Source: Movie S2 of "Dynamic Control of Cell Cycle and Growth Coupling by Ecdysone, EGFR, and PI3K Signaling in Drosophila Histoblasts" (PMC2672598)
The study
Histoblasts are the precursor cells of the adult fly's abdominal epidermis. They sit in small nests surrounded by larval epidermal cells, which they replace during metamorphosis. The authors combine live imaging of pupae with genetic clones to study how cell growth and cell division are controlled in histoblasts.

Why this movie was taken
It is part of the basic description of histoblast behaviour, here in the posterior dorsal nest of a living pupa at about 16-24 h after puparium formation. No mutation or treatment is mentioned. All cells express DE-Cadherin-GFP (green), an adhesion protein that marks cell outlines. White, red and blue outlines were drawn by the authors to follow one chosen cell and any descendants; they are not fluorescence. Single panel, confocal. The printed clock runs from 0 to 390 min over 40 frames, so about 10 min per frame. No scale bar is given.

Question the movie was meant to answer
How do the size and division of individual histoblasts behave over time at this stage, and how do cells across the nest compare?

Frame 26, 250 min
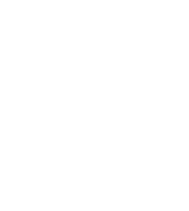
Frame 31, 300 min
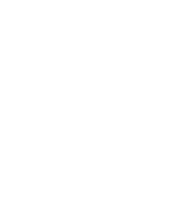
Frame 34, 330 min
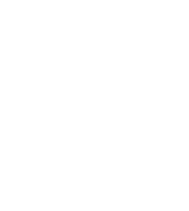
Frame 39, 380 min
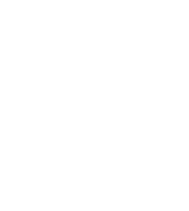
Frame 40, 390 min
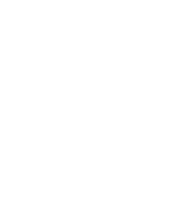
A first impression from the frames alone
A single cadherin-rich profile in the histoblast sheet shrinks to a vertex, a candidate histoblast extrusion. Seen: one stretch of junction becomes conspicuously intense by about 230-300 min. It resolves into a small four-sided profile at 310-340 min, then contracts to a small patch from 350 min and to a point-like vertex by 390 min, while neighbours keep normal outlines. Known: DE-Cadherin concentrates where a cell constricts apically. Inference: one cell is constricting out of the sheet, well away from the main cadherin-rich cluster and the collapsing larval cell. It could be an eliminated histoblast, a leftover larval fragment or a delaminating specialised precursor. Loss of individual histoblasts in a spreading nest is not mentioned in the background, and the notes do not describe this site.

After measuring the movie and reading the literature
A few adult skin precursors drop out
While the precursor cells of the fly's adult belly skin multiply, a few of them shrink at the surface until only a bright dot remains and apparently leave the sheet, a minor loss that the source paper already reports in normal tissue.

First, what cannot be tested: the movie has no depth, lineage, caspase or myosin signal and stops at 390 min. Exit from the sheet, death and cause are therefore inferences.

Histoblasts replace the larval epidermis by dividing and spreading, and a spreading sheet can also lose cells. The first reader saw one bright junction become a four-sided profile that shrank to a vertex.

The shrinkage is real, but it involves two neighbours. A strip-shaped cell on the right (S) narrows from 128-168 px2 in frames 18-24 to a bright bar at frames 28-31 and a dot at frame 32. That bar is the 'intense junction'. The four-sided cell on its left (Q) was already separate: 148-224 px2 in frames 20-28, 88-102 in frames 32-35, then 70, 48, 29, 11 and 3 px2 in frames 36-40. These are hand tracings, because automatic segmentation failed on both cells. As controls, the tracked sister cells grew and regions around Q kept medians of 215-324 px2 in frames 33-40. Drift and repeated frames do not explain it.

What are the cells? Q goes back to about frame 9-12 as a small dark polygon among histoblasts, which argues against a larval remnant. S is secure only from frames 17-18. A second site gives the one lineage argument: a cell rounds up and divides at frames 15-17, and its left daughter shrinks from 131 to 12 px2 by frame 27. The right daughter grew first, then collapsed by frames 28-30, with less certain identity. So three outlines clearly and one probably collapse in this one movie, and one of the four is clearly both born by division and lost. The two other movies opened cannot show outlines.

The source paper already reports this kind of event: about 5% of egfr clone cells delaminate, not significantly different from wild type. It also found hardly any caspase-positive histoblasts and no delamination in dp110 clones. Figure S1B, the figure for this experiment, shows only division; Figures 4, 5 and 7 show no cell loss. Later tracking of dorsal nests (PMC8967408) measured cell loss as a minimal contribution to growth. Larval cells delaminate by similar constriction (PMC3314956).

The finding is an ordinary, known kind of event, partly misdescribed. What remains is a hint that losses come in pairs, at two sites in one movie, which may be chance. Tracking every lost cell's lineage and neighbours in z-stacks of several pupae would test it.

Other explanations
1. Larval epidermal cell remnant, about 12% for Q and 20% for S. For: internal signal is slightly raised and a larval border lies above. Against: Q is a small dark polygon from about frame 9-12 and never joins a larval cell in the frames viewed. S is traced securely only from frames 17-18.
2. Sensory organ precursor or other specialised cell, about 5%. For: a small, cadherin-rich cell. Against: it is lost apically without dividing and a neighbour is lost too. No reporter.
3. Fold, focus change or overlying haemocyte, about 5%. For: blur at frame 30, no depth information. Against: a closed outline over many frames and steady loss over frames 35-40 while surrounding cells stay sharp and large.
4. Neighbour exchange or temporary constriction, about 3%. Against: a whole face is lost, not an edge. Re-expansion after 390 min is not excluded for Q; S's site shows no return from frames 34 to 40.

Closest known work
Nearest: PMC2672598 (source, opened). Same tissue and stage, about 5% histoblast delamination, as in wild type. Left over: only visible examples and where they lie.
PMC8967408 (Davis 2022, opened as passages): tracked dorsal nests and split growth into division, area and cell loss ('extrusion', death or delamination), a minimal negative contribution. Same phenomenon; anterior-nest lineages, not this posterior nest.
PMC3314956 (Bischoff 2012, opened as passages): larval cells constrict, delaminate and die, with DE-cadherin::GFP. Same process, different cell type.
PMC11472926 (opened as passages): larval cell apoptosis changes from isolated to clustered, with less junctional E-cadherin. Different cells.
PMC4538364 (opened as passages): histoblast apoptosis in miR-965 mutants and on string overexpression, early phase. Different genotype and stage.
PMC3415437 (not opened, abstract only): extrusion of male A7 precursors at later stages.
Bischoff and Cseresnyes 2009, cited by these papers, was not found by search, so not compared.

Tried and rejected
Watershed of Q and S over-split, giving no clean trend; hand polygons with overlays were used instead. The brightest-blob search jumped between S, Q and the larval border. The left cadherin-rich cluster also contracts to a patch by frame 40, but its cells could not be followed, so it is not counted. Movie S6 shows bright round bodies and fragments among histoblasts that cannot be assigned to histoblasts, larval debris or haemocytes. Automatic fill of the authors' outlines failed at frames 12, 24 and 35.

